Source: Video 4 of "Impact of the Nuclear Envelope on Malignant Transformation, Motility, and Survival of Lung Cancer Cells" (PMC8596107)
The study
The authors compare nuclear pore complexes (NPCs) in human non-cancer cells and in lung cancer cells of low and high metastatic potential, and test compounds used to loosen the NPC's permeability barrier.

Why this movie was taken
It is one of a set of 2D motility recordings of highly metastatic A549_3R cells, untreated or exposed to a barrier-loosening compound, a chemically similar negative control, or a combination. Here the medium contains 2% 1,6-hexanediol. Cells were seeded on a collagen-based matrix, left to attach for at least 3 h, and kept in the compound for 10 min before recording. Single panel, transmitted light, greyscale, no fluorescent marker. 61 frames, one every 10 min, for 10 h. No scale bar or printed clock.

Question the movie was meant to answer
How do the position and shape of the cells behave over 10 h in the presence of this compound?

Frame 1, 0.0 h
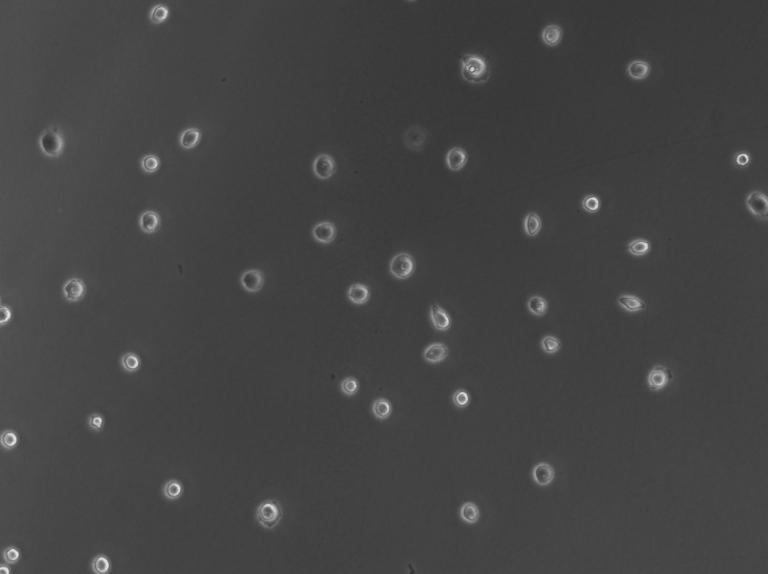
These are single A549_3R lung cancer cells on a collagen-based matrix. Such cells normally grip collagen through integrins, then spread and crawl as actin polymerisation pushes a lamellipodium forward and myosin contraction pulls the rear along. Transport through their nuclear pores depends on FG-nucleoporins, whose weak hydrophobic contacts form the permeability barrier. 1,6-Hexanediol disrupts such contacts and loosens the barrier, but it also impairs many kinases and phosphatases at 1% [PMC7948595] and altered actin and microtubules in yeast at 5% [PMC10376917]. The recording therefore tests whether the cells can still change shape and move, and cannot by itself assign any effect to the pores.

After at least 3 h of attachment and about 10 min in the compound, the cells are sparse and mostly solitary. Most are compact and round or oval with bright phase halos; a few are tapered or spindle-shaped, suggesting some polarity. The two largest, one in the upper field and one near the bottom, carry a thin skirt around a bright body, a sign of early spreading. Several others have dark interiors and are probably flatter than the bright ones. One blurred cell lies out of focus and is probably loosely attached. Cells in the hexanetriol negative control also start mostly round, so incomplete spreading is a likelier reason for this shape than retraction.

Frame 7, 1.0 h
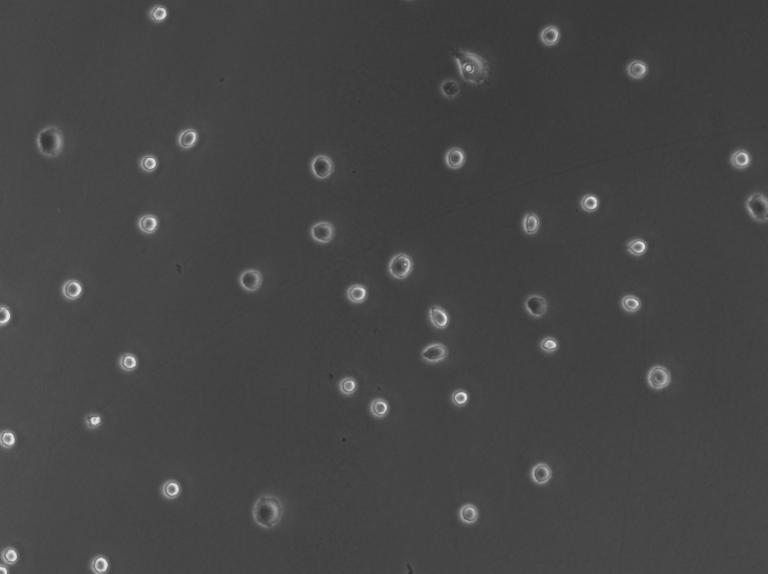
Most cells are rounding up, but a few first flatten. The spindle-shaped cell in the right-hand group shortens into a compact oval over about 40 min, a neighbour loses its pointed ends, and irregular margins become smooth. Net displacement is negligible: the small shift shared by all cells is stage drift. Probably protrusion and adhesion are failing while cortical tension draws the cells round, but the frames cannot show whether pores, cytoskeleton or membrane are responsible.

The large upper cell does the opposite. Its bright body thins out, its outline grows by about 40%, and it draws out a pointed corner during the first hour, so actin-driven spreading still works in it. The large bottom cell also loses its bright centre within 20–30 min and covers about 30% more area with an irregular thin edge. Since flat cells look dark in phase contrast, this is more likely spreading than loss of cytoplasm, although water uptake could add to it. A smaller cell right of centre darkens more gradually and gains about a fifth in area; there spreading and swelling cannot be told apart.

The out-of-focus cell has left its place, and within 10 min one lies beside the large upper cell, probably the same cell having settled.

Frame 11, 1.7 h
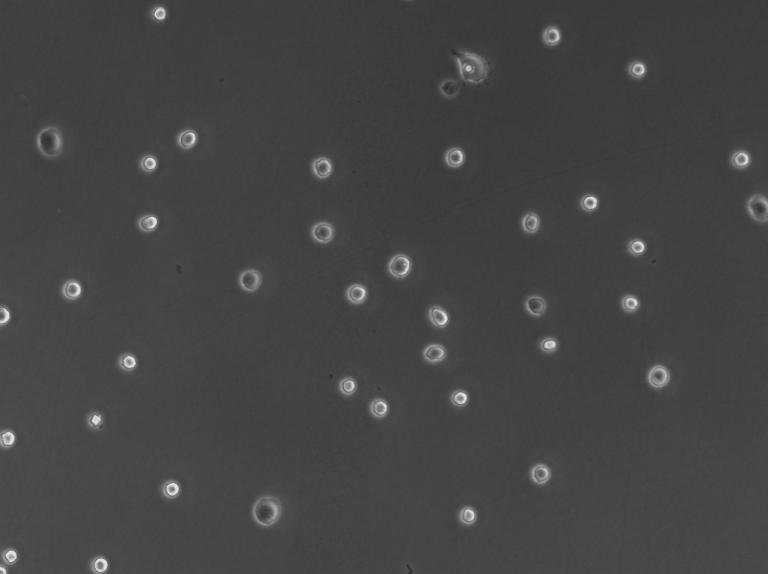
The cells keep rounding in place and none is crawling: over these 40 minutes each stays where it was, with no new lamellipodium and no tail retraction. The pointed cell of the central pair shortens gradually into a smooth oval and its neighbour blunts slightly, as expected if residual adhesions or protrusions give way to cortical tension.

The cells that looked pale are beginning to thicken again. The large bottom cell still has a dark interior, but its ragged edge becomes a smooth rim that brightens on one side. The smaller cell right of centre regains some brightness, and an upper-central cell that began dark turns into a bright ring. This favours flattened cells pulling in their edges over membrane leakage, which should not reverse. In one left-hand cell the bright contents shift to one side and leave a pale lobe on the other, probably a large bleb or uneven condensation.

The large upper cell keeps its spread outline and pointed corner without advancing, so its earlier protrusion has stalled and the shape is probably held by persisting attachments.

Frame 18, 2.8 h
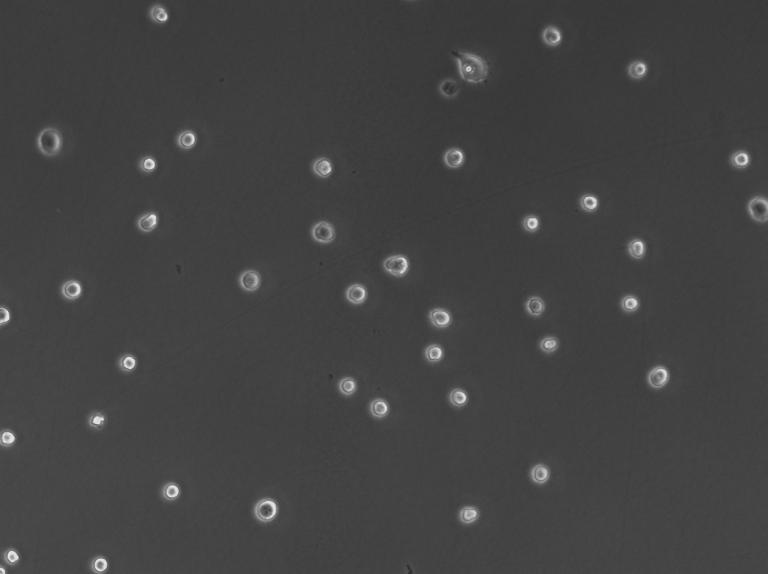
The cells still do not crawl, but they round up and thicken in place. By about 2.5 h nearly all have a bright rim or body. The large bottom cell draws in from about 1.8 h, losing roughly a quarter of its area by 2.8 h and gaining a thick bright rim. This is what a flattened cell does when its adhesions let go and cortical tension pulls it round, though loss of swelling water would look similar. The large pale cells at the left and right edges follow much more slowly.

The lower cell of the central pair and an oval cell in the right-hand group also become compact and round by about 2.3 h, extending the loss of polarity. In the recording of untreated cells, spreading and elongation continue over the same hours, so this rounding is not what these cells do by default on the matrix.

A small lower-left cell changes outline repeatedly, and the large central cell becomes lobed in the last 10 minutes. Cortical blebbing is a likely cause, implying that some contractile or pressure-driven activity persists without productive adhesion. The large upper cell keeps its pointed corner without advancing.

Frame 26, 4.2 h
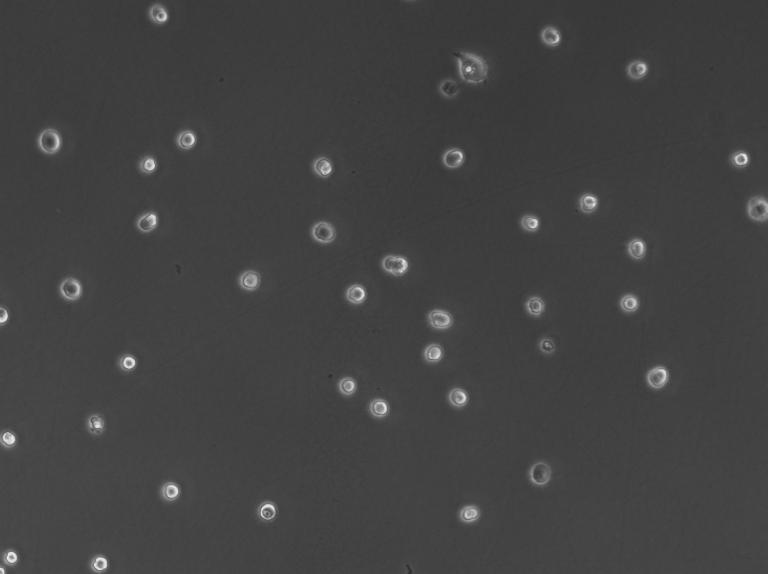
Individual cells now fail abruptly, each at its own time, while most stay round and none crawls. A cell in the right-hand group loses its bright interior between 3.0 and 3.3 h, becoming a dim, granular body with a short-lived pale envelope on one side. A lower-right cell stays compact until 4.0 h, then within about 10 minutes becomes broader and pale; a left-hand cell also slowly darkens from about 3.5 h. Such sudden loss of phase density suggests membrane rupture with leakage of cytoplasm, probably necrotic, though no viability dye confirms it. The staggered timing suggests damage accumulates until each cell crosses a threshold.

The small lower-left cell behaves differently: it keeps its dense core and puts out pale lobes in changing directions from frame to frame, so it is cycling blebs rather than failing. The large bottom cell shrinks to about half its widest outline and becomes a small bright ring, which completes its rounding, perhaps with some water loss. The central cell stays two-lobed for over an hour, more like a stalled bleb than a cycling one; arrested division is possible. The upper cell keeps its pointed corner without advancing.

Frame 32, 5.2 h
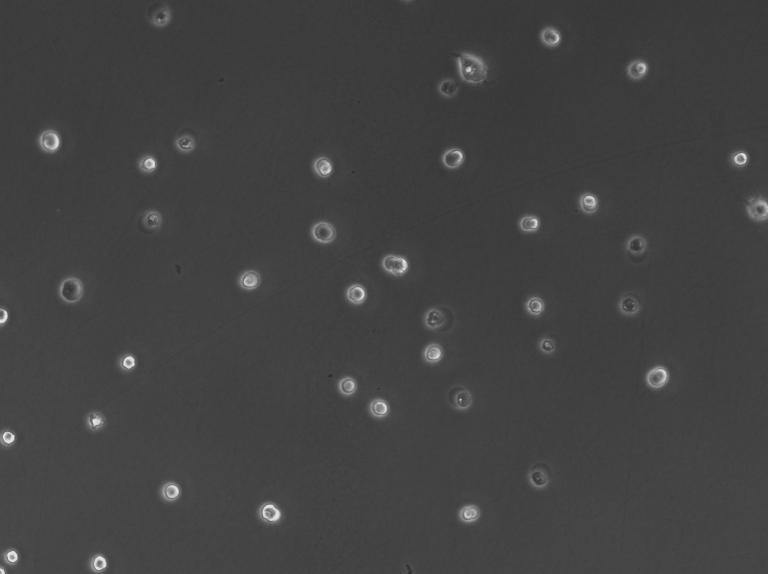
Cell failure has become much more frequent: over this hour about eight cells lose their bright, phase-dense interiors, each within roughly 10–20 min, and none of them recovers. The upper cell of the central pair balloons at 4.3 h and is a dim granular remnant by 4.5 h, while its lower partner stays bright. One right-hand cell likewise broadens and darkens at 4.8 h, then dims by 5.0 h, when three others also fail. The broad, pale lower-right cell collapses into a small dark body by 4.3 h.

Several remnants sit inside or beside a faint, wider envelope. This is probably a ballooned plasma membrane around the residual nucleus and cytoskeleton. In necrosis generally, swelling lifts the membrane off a weakened cortex into blebs before it ruptures [PMC3513597], which fits better than classical apoptosis, though no dye confirms death. A left-hand cell failing at 4.7 h balloons on the side where it had carried a pale lobe for hours. Scattered neighbours surviving argues for differing tolerance to accumulated damage.

The small lower-left cell goes on blebbing around a dense core. The large bottom cell enlarges again by about a third and bulges on one side, yet stays bright. The central cell stays two-lobed, the upper cell keeps its corner, and no cell crawls.

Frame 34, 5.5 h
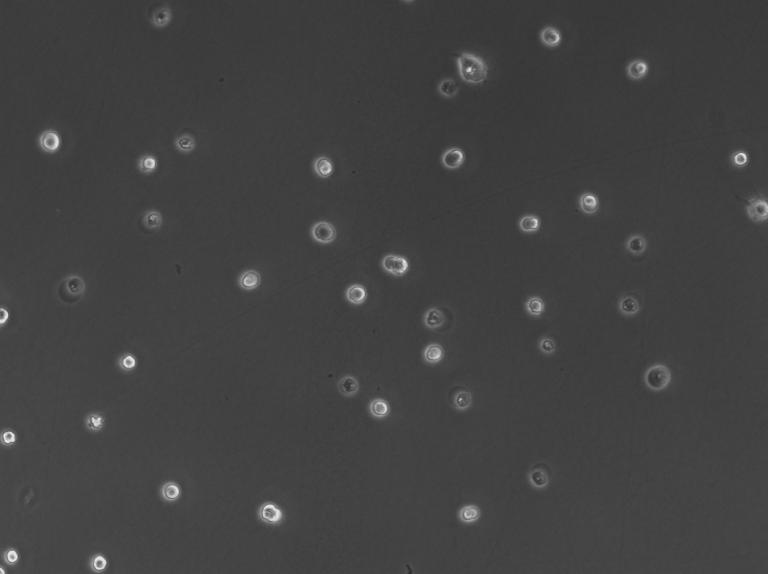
The cells keep failing one at a time, and one now shows swelling leading to collapse. The large, dark left-hand cell fades by 5.3 h while still broad, then by 5.5 h is a small granular body off-centre inside a faint wider outline. This supports my reading of the envelopes as ballooned plasma membrane: the cell probably takes up water, leaks its soluble contents, and leaves nucleus and cytoskeleton behind. Envelopes around a few older remnants are fainter, perhaps because that membrane is rupturing or dispersing.

Two more cells fail at different speeds. A compact lower-central cell goes from bright to dim and granular within 10 minutes, with no swelling caught, whereas the oval lower-right cell rounds, broadens and darkens only in the last 10 minutes and may be entering the swollen stage.

The small lower-left cell continues to bleb around a dense core. A bright cell at the right edge shows a faint thin strand at its margin by 5.5 h, too weak yet to tell a protrusion from a matrix fibre. The central cell stays two-lobed, and no cell crawls.

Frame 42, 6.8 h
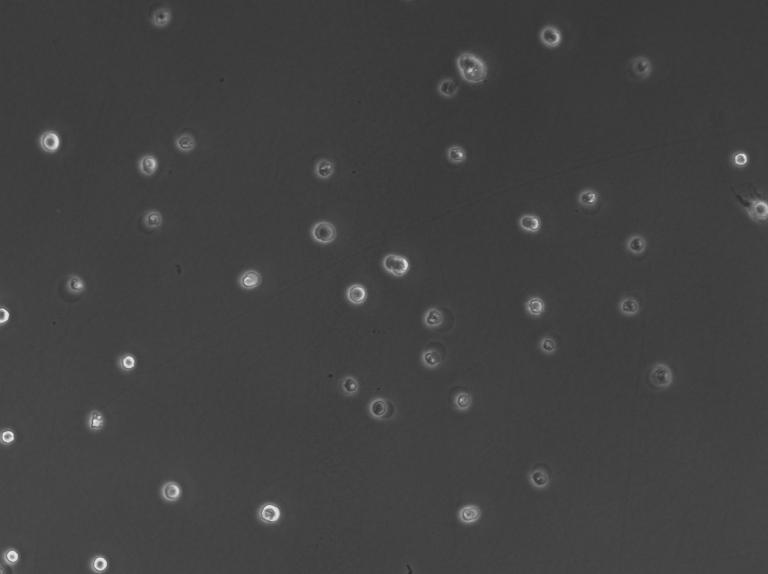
The cells continue to die one by one: seven more lose their bright, phase-dense interiors. The swollen lower-right cell is dim and granular by 6.0 h, so swelling did precede its collapse. The dark upper-central cell shrinks to a small remnant between 5.7 and 6.0 h, and a right-hand-group cell balloons at about 6.3 h and has collapsed by 6.7 h. This repeated order favours failed volume control followed by leakage, although no dye confirms rupture. The lower-central cell stays bright until 6.7 h, then within about 10 minutes darkens beside a wide, one-sided blister. A cell above it shows a similar envelope at 6.2 h that later fades. The plasma membrane probably detaches from the actin cortex, balloons where it is weakest, then ruptures or deflates.

One right-edge cell does something new: the strand at its margin darkens and thickens from about 5.8 h into a tapered process nearly a cell diameter long, with finer ones beside it. Such dark, tapered processes are how untreated cells of this line protrude, so this is probably a late protrusion, although tension on a matrix fibre could contribute. Its body has not yet moved.

The upper cell withdraws its pointed corner and becomes smaller and rounder. The central cell remains two-lobed and the lower-left cell keeps blebbing.

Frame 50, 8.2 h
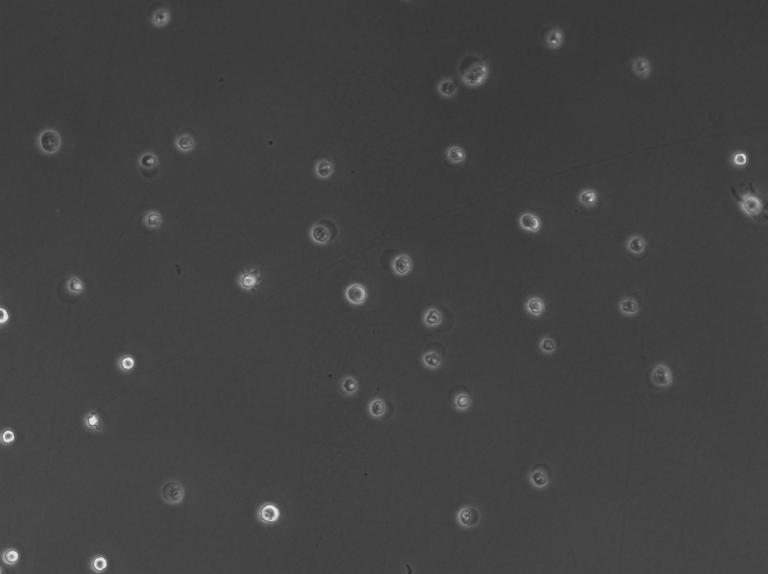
The cells continue to fail by the swell-and-leak route: about eight more lose their phase-dense interiors. A lower-left cell thins from about 7.2 h and leaves a granular body inside a wide envelope. The upper cell balloons at 8.0 h and collapses beside a one-sided blister by 8.2 h, again placing swelling before collapse. The far-left cell stays bright until 7.7 h and is broad and pale by 8.0 h, whereas a large central cell is already a granular body beside an envelope at 7.7 h, with no swollen stage caught. The two-lobed central cell dims by 7.5 h; its pale lobe becomes the envelope and a single round remnant stays, so the lobe was a stalled bleb rather than a second daughter cell.

One left-central cell behaves differently: from 8.0 h it has a bright core ringed by many small projections. This is probably widespread blebbing, suggesting an active actomyosin cortex and perhaps apoptosis-like death.

The right-edge cell moves about a third of its diameter toward its dark processes between 7.0 and 8.2 h, and a flat skirt shows on its trailing side. Protrusion followed by body movement suggests a weak attempt at crawling, though recoil along a tethering fibre would look alike. Most other bright cells are small and compact.

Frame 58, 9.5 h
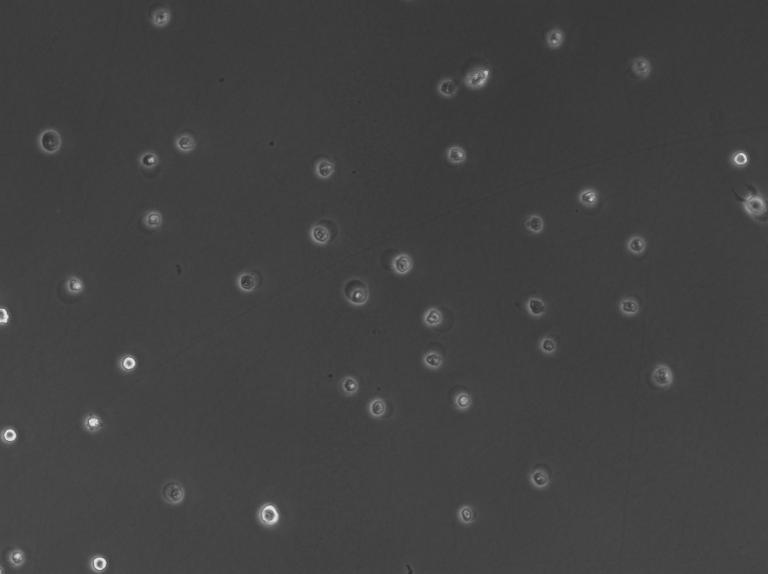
The remaining cells keep losing membrane integrity: about five more collapse, leaving about eight bright cells, mostly small and compact and mostly toward the left and lower margins, with two at the right edge. Pace still varies. A right-hand-group cell goes from bright to dim between 8.2 and 8.3 h with no swelling caught, and the one below it dims by 8.7 h. The broad, bright-rimmed central cell thins slowly until 9.0 h, then by 9.3 h is a small dense remnant inside a wide envelope, probably the nucleus and collapsed cytoskeleton after soluble cytoplasm has leaked out.

The blebbing left-central cell loses its projections and is dim and granular, with a faint envelope, by 8.8 h. This weakens my apoptosis-like suggestion: blebbing probably preceded the same leakage, although apoptosis followed by secondary necrosis remains possible.

The upper cell's blister disappears after 8.2 h, consistent with rupture or deflation. The right-edge cell drifts partly back from its processes, which stay out while a dark, flat patch widens beside them. It is probably still attached and protruding, but it makes no sustained headway, so motility cannot be separated from toxicity here.

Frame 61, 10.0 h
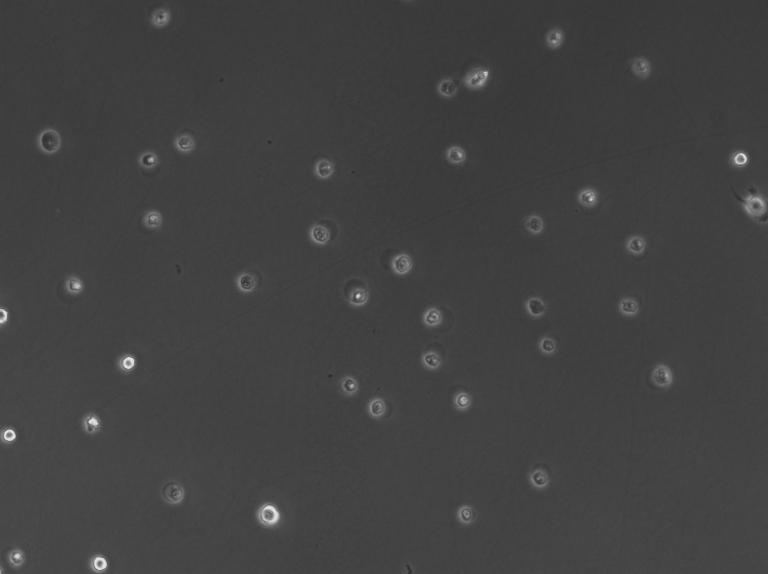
The population has nearly reached its end state: no further cell visibly collapses in this half hour, and the granular remnants stay where they are, probably as leaked-out nuclei and cytoskeleton still stuck to the matrix. The central remnant's ballooned envelope becomes less distinct, consistent with slow deflation of the plasma membrane.

The small lower-left cell is the clearest sign of life. It pushes out dark, low-density lobes on two sides by 9.7 h, draws them partly back by 9.8 h, and is compact around its bright core by 10.0 h. Such reversible blebbing probably needs a working actomyosin cortex and some ATP, so this cell is not yet a passive remnant, but it gains no ground. The right-edge cell keeps its dark processes and flat skirt without further advance.

The other five or six bright cells stay compact, which shows retained density but not viability. Over 10 h most of the cells rounded up and then failed, and none travelled as much as a cell diameter. The motility loss here cannot be separated from toxicity or assigned to the nuclear pores.

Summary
A549_3R cells crawl by coupling actin-driven protrusion and myosin contraction to integrin grip on collagen. Here that coupling is lost in nearly every cell. In the first hour the large upper and bottom cells still flattened, but by about 2.5 h almost all cells had rounded and thickened in place. From 3.2 h they failed one by one: 31 of 39 tracked cells abruptly lost their phase-dense contents by 9.3 h, half of the failures falling before about 6.3 h. Many swelled first, then left a dim granular body inside or beside a ballooned envelope. This probably reflects failed volume control, membrane detachment from the cortex and leakage of cytoplasm, as in oncotic necrosis [PMC3513597], although no dye confirms it. Two cells stayed visibly active late: a small lower-left cell blebbed to the end, and a right-edge cell put out dark processes from about 5.5 h and shifted about a third of a diameter toward them before slipping partly back. Whether nuclear pores contributed is not visible.

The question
The movie answers what position and shape do. No cell travels as much as its own diameter in 10 h; small displacements come from stage drift, the right-edge cell's brief shift, or remnants settling off-centre. Shape goes from compact, oval or tapered at 0.0 h to mostly round by 2.5 h, mixed intact and collapsed cells at 5.2 h, mostly remnants at 8.2 h and a near-stable end state at 10.0 h. The other recordings of the set sharpen this. Untreated cells spread, elongate and crawl, and about half the cells in the 1,2,3-hexanetriol control become clearly elongated, so neither the matrix nor the presence of a similar alcohol explains the rounding. By video number this is the 1,6-hexanediol recording, so the compound is the likely cause, though each condition is one field. Rounding precedes the first collapse by about an hour, so early motility loss is not simply death; later loss is. Pore loosening cannot be singled out, because hexanediol also impairs kinases and phosphatases [PMC7948595].

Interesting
1. Rounding and collapse may be separate effects. In the 1,2-cyclohexanediol recording cells also round up, yet nearly all stay bright for 10 h; where 1,6-hexanediol is present, alone or at 1% in the combination, most collapse. I am moderately confident, with one field each. Test with dose series of each compound, an impermeant dye, washout and a nuclear-import reporter.

2. Blisters form on one side and some last over an hour. In the two-lobed central cell and one left-hand cell the blister arose where a pale lobe had sat for hours, so a local weak point in membrane–cortex attachment may be set long before rupture. Test with membrane, F-actin and ezrin reporters, plus an osmotic protectant.

3. Cells fail hours apart under shared exposure, and outline size, either at the start or at 2.5 h, does not predict when. The bottom cell spread, shrank to half, re-enlarged and survived. Cell-cycle stage, adhesion or metabolic reserve could set tolerance; confidence is low. Test with cell-cycle and ATP reporters in many fields.

